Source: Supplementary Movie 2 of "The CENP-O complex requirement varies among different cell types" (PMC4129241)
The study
The authors remove CENP-U, a kinetochore protein of the CENP-O complex, from mice and from several cultured cell types, and ask what it does for chromosome segregation and cell survival.

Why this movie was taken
It follows chromosomes in living mouse embryonic stem cells lacking CENP-U. The cells carry one floxed and one disrupted CENP-U allele; 4-hydroxytamoxifen activates Cre to delete the floxed copy. The paper's timed live-cell measurements were made 4 days after adding the drug. Histone H2B-RFP marks nuclei and chromosomes, shown in greyscale. Single panel, confocal, 60x objective, 38 °C. The methods give one time point every 5 min, with z-sections 0.3 µm apart. There are 16 frames; the last is stamped 01:00 (probably h:min), while the first shows no clock. The scale bar is probably 10 µm, as in the matching figure.

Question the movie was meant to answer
How do the chromosomes of cells lacking CENP-U look and behave over time?

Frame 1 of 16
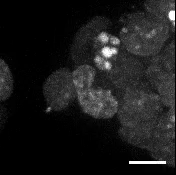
These are mouse embryonic stem cells, which divide rapidly and grow as crowded colonies, here at the colony's edge. H2B-RFP sits in nucleosomes, so it reports where the chromatin is and how tightly it is packed, but not kinetochores or spindle microtubules. Normally each chromosome builds a kinetochore on its centromere, sister kinetochores attach to opposite spindle poles, and the checkpoint delays anaphase until attachment is complete. CENP-U belongs to the CENP-O complex, part of the inner kinetochore; in other vertebrate cells this complex helps make attachments robust and recruits Plk1. The movie asks whether chromosomes still align and separate, and whether cells survive, after Cre deletes the gene.

At this moment most cells are in interphase, with smooth, dim nuclei and a few denser foci, probably clustered pericentromeric heterochromatin. The central nucleus has a small lobe adjoining a larger one, with coarser, brighter chromatin. It could be one misshapen nucleus, perhaps left by an earlier faulty division, or two nuclei overlapping; the texture may hint at early condensation. Beside it, chromatin is packed into several compact, rounded bodies, most likely the fragmented nucleus of an apoptotic cell. No metaphase plate or anaphase is visible, and one frame cannot tie these abnormalities to CENP-U loss.

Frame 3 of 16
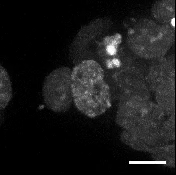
The central cell reshapes its nucleus within roughly ten minutes, and is probably in early prophase. The two lobes broaden and the cleft between them fills until they form one plump, still slightly waisted body. The chromatin runs continuously through the waist, so a single misshapen nucleus now looks more likely than two overlapping ones, although rotation or a shift in focal depth could produce part of the change.

Its chromatin stays brighter and more granular than in neighbouring nuclei, as if condensing, but no separate chromosomes can be resolved. The dark gaps inside are probably nucleoli, which exclude most DNA, and the sharp nuclear edge suggests the envelope is still intact. Kinetochores would capture most microtubules only after it breaks down, so CENP-U's role has not yet been tested here.

The neighbouring fragmented chromatin regroups into fewer clumps but stays compact, with no sign of decondensing, which fits a dying cell. Other nuclei remain in interphase.

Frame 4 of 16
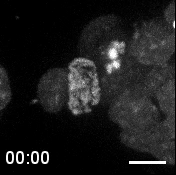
The central cell crosses from prophase into mitosis proper, probably at nuclear envelope breakdown. Within about five minutes its granular chromatin resolves into thick, brighter threads with dark gaps between them, as condensin and mitotic kinases would compact each chromosome. The waist is gone, the chromatin mass has narrowed, and its smooth edge has become notched, with chromosome ends jutting out at one end, which suggests that the envelope no longer holds them in. H2B-RFP does not mark the envelope, but the authors start their clock here, probably for this reason. That timing fits: twelve 5-minute steps lead to 01:00 at the last frame.

Many chromosomes still line the former nuclear rim, as is usual just after breakdown, so they have not yet gathered toward an equator. Spindle microtubules can now reach the kinetochores, and the test of attachment without CENP-U begins. The neighbouring fragmented chromatin stays compact, and the surrounding nuclei remain in interphase.

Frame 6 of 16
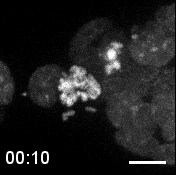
The central cell is in prometaphase: most of its chromosomes are being drawn together, but a few have been left out. Five minutes after breakdown the nuclear outline collapses into uneven arms with open gaps. By 00:10 the arms have pulled in to a shorter, brighter, lobed mass of thick chromosomes around a small clear centre. Dynein and microtubules at the kinetochores probably do most of this gathering, and the clear space may be where the spindle is forming. So many chromosomes evidently still move inward, although H2B-RFP cannot show how they are attached.

At least two short rods, consistent with mouse chromosomes, lie apart near the former end of the nucleus, and one has a smaller piece beside it. They were probably left behind as the mass withdrew, either unattached or held toward one pole. Weak attachment without CENP-U could explain this, but stragglers are also common in normal early prometaphase, so what matters is whether they join later. The neighbouring fragmented chromatin remains compact.

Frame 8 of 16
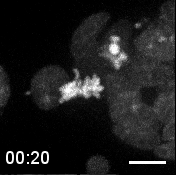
The central cell gathers most of its chromosomes into a metaphase-like plate, passing from prometaphase toward metaphase within ten minutes. The lobed mass first flattens into a broad band and its central clearing closes. By 00:20 it is a narrower, brighter bar, as expected when sister kinetochores are pulled toward opposite poles and chromokinesins push the arms outward. Alignment can therefore go far in this cell, if CENP-U is indeed gone.

The stragglers move too: at 00:15 a single rod-like body lies closer to the band, and by 00:20 none remains on that side. They have probably joined the plate, which weakens the idea that they could not attach, although leaving the imaged depth is possible.

Alignment is still incomplete. One chromosome projects from the plate's opposite face, and the plate is ragged and pinched near its middle. Mouse centromeres sit near chromosome ends, so projecting arms alone can be normal; this one may be a late aligner or a chromosome slipping out. No sisters have separated.

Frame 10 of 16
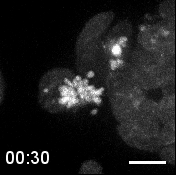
The central cell has not yet entered anaphase: no sister sets separate by 00:30, and one or two chromosomes lie clear of a plate that now looks broader and less orderly. By 00:25 the narrow bar, about 5 µm deep, has opened into a gapped rosette about 8 µm deep, with one compact body off the stragglers' side. The plate keeps its length of about 12–13 µm, as expected if the spindle tilts and turns an edge-on plate partly toward a face-on view, so the broadening need not mean that alignment is being lost. Five minutes later it is a ragged, partly cleft mass, with one compact body clear of it on each side, roughly 5 µm from the plate's midline and each about the size of a chromosome seen end-on or a short one.

Tilt explains these separate bodies less easily. They probably lie toward the two poles, either never aligned or lost from the plate; one is on the stragglers' side, so a straggler may never have joined. In human cells depleted of CENP-Q, a partner of CENP-U in the same complex, some chromosomes stay trapped near the poles (PMC4282051), so weak attachment without CENP-U would fit, though normal cells also have late aligners. Unattached kinetochores would keep the checkpoint active, consistent with the absence of anaphase at 00:30.

The neighbouring dying cell's chromatin separates further into compact clumps.

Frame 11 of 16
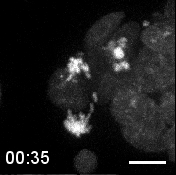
The central cell enters anaphase and pulls its chromosomes into two sets within five minutes, but at least one chromosome or chromatid lags behind. Separase has presumably cleaved cohesin, and shortening kinetochore fibres plus spindle elongation would carry the sets to about 15 µm apart, if the bar is 10 µm. Arms trail from both sets toward the midzone, as expected when mouse chromosomes are led by centromeres near their ends.

Two short rods lie in line at one side of the midzone: one isolated, the other nearly continuous with an arm trailing from one set. They could be sisters separating late, or chromatids held back by merotelic attachment, which the checkpoint does not sense well. Weak attachment without CENP-U would fit, but lagging also occurs in normal cells. The rods lie on the same flank of the spindle as the two off-plate bodies of five minutes earlier and may be the same chromosomes, but with one image every five minutes they cannot be traced.

Anaphase so soon after those bodies were seen means that any checkpoint signal they raised was either quickly silenced or too weak to hold the cell.

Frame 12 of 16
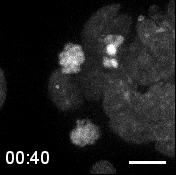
The central cell completes anaphase and is probably entering telophase, with its two chromosome sets gathering into separate daughter masses. Their centres move from about 15 to 20 µm apart, if the bar is 10 µm, probably through continued spindle elongation, perhaps helped by the daughters moving apart. The trailing arms draw in, leaving rounded, finely granular masses with a short lobe still facing the midzone. Each mass covers more area than the set it came from and its H2B-RFP is less intense, while the dying neighbour's chromatin stays bright, so general bleaching is unlikely and early decondensation is probable. One daughter dims much more than the other, which a difference in depth could explain. The nuclear envelope is probably re-forming, but neither it nor the cleavage furrow is labelled.

Neither lagging rod remains in the midzone, and no separate chromatin body is visible there. They probably caught up with the daughter sets, which favours late but resolved segregation over lasting merotelic trapping, although one could lie outside the imaged depth. The mass nearer the dying cell looks larger and brighter than its sister, but the two sets were about equal in brightness five minutes earlier, so this is weak evidence for an unequal share of chromosomes. Nor could the image reveal an error of one chromosome.

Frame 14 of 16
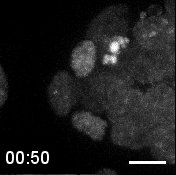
The two daughter cells rebuild interphase-like nuclei, moving through telophase into early G1. By 00:45 the knobbly chromosome masses have become smooth-edged, and the lobes facing the midzone are gone. By 00:50 both nuclei are dimmer; the one beside the dying cell keeps its oval shape, while its sister is drawn out from an angular body into an oblong. Loss of Cdk1 activity probably lets condensin release its grip and membrane seal around the chromatin, so nuclear import can swell it. The dying neighbour's clumps stay bright while both daughters go on dimming, which favours decondensation over bleaching or a focal shift. Both nuclei remain brighter than their interphase neighbours, so decondensation is incomplete.

The daughters stop separating, and their nuclei come closer, from about 21 to 18 µm apart between 00:45 and 00:50 if the bar is 10 µm. They are probably respreading against the colony after rounding, though cytokinesis itself is unlabelled.

No micronucleus appears beside either daughter, which supports the lagging rods having rejoined the main sets, although a small one outside the imaged depth, or a miscounted chromosome within a nucleus, would go unseen.

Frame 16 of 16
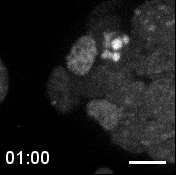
The two daughters continue into early G1, enlarging their nuclei, probably through import across the re-formed envelope as chromatin loosens. The nucleus beside the dying cell first lengthens, then widens slightly. Its sister turns from an oblong into a broader wedge and shifts inward against the colony, probably as that daughter respreads and renews contacts with its neighbours. The earlier dimming has levelled off, and both nuclei remain brighter than those of interphase cells, so decondensation has slowed or is still incomplete; no nucleolus can be made out with confidence.

No micronucleus or chromatin bridge is visible, so the lagging rods left no visible trace. The small focus at the rim of the interphase nucleus between the daughters was already beside that nucleus before this division, so it is not one of them. The dying cell's chromatin spreads into more distinct clumps, through further fragmentation or rotation.

This cell therefore aligned most chromosomes, entered anaphase 30–35 minutes after envelope breakdown on the movie's clock and formed two nuclei. Without a control or chromosome counts, its stragglers and laggards cannot be pinned on CENP-U loss, and 25 minutes is too short to judge the daughters' survival.

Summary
Each mouse chromosome builds a kinetochore at its centromere. Sister kinetochores attach to opposite spindle poles, and the checkpoint holds anaphase until attachments form. CENP-U's complex is thought to strengthen those attachments, while H2B-RFP reports only chromatin. One embryonic stem cell at a colony edge completes a division here. Before the clock starts, its waisted nucleus fills out and its chromatin condenses. Nuclear envelope breakdown is probably at 00:00. By 00:10 most chromosomes gather inward, leaving at least two stragglers, and by 00:20 they form a ragged bar. At 00:25–00:30 the bar broadens without shortening, probably mostly through spindle tilt; one body lies off it at 00:25 and two at 00:30. At 00:35 the sisters have separated, with at least one lagging rod. By 00:40 two rounded masses about 20 µm apart have formed and no laggard is visible. From 00:45 to 01:00 both nuclei smooth, enlarge and partly decondense into early G1. A neighbouring cell, probably apoptotic, keeps its chromatin fragmented throughout.

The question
The movie answers the question partly. If CENP-U is gone from this cell, its chromosomes can still condense, gather into a plate and separate into two sets, with anaphase 30–35 minutes after breakdown on the movie's clock (frames 4–12). Alignment looks imperfect: stragglers lie apart in frame 6, off-plate bodies in frames 9 and 10 and a laggard in frame 11. By frames 12–16 no lagging body, bridge or micronucleus is visible beside the daughters. The paper's two companion movies of CENP-U-deficient cells also show bodies off the plate and a laggard, with separated sets by 00:40 and 01:00, so the pattern recurs, but none of the three is a control. Without a control, kinetochore label or chromosome count, the movie cannot show whether CENP-U loss caused these defects, delayed mitosis or left one chromosome misplaced. The daughters' survival is untested here; in the longer companion movie, cells that are probably the daughters break into compact bright chromatin at about 07:15.

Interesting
First, the off-plate bodies at 00:30 are followed by anaphase by 00:35, with laggards on the same flank of the spindle. The bodies could be late aligners that joined just in time, or chromosomes that a weakened checkpoint did not wait for. In CENP-Q-depleted human cells, polar chromosomes instead come with a long mitotic delay (PMC4282051), which this cell does not show. I have low confidence in either reading. Imaging labelled centromeres and Mad2 every 30 seconds, with controls and CENP-U rescue, would separate them.

Second, the interphase cell beside the dividing one has a small H2B focus that lies at or outside its nuclear edge in frames 1–8, over the nucleus in frames 9–14 and near the rim again in frames 15–16. It was there before the division, so it is not a laggard. It could be a micronucleus from an earlier missegregation, or debris. Confidence is low. Lamin, DNA and centromere staining would test it.

Third, a dim crescent-shaped nucleus borders the dying cell's chromatin, and in frames 7–11 a dark cleft separates it from a second dim body that surrounds the bright clumps. That body could be the dying cell's remaining chromatin or another nucleus above or below it. A neighbouring stem cell may be engulfing the corpse, or simply be indented by it. The crescent and cleft are clear, but engulfment is a guess. Membrane and lysosome markers with a caspase reporter would test it.

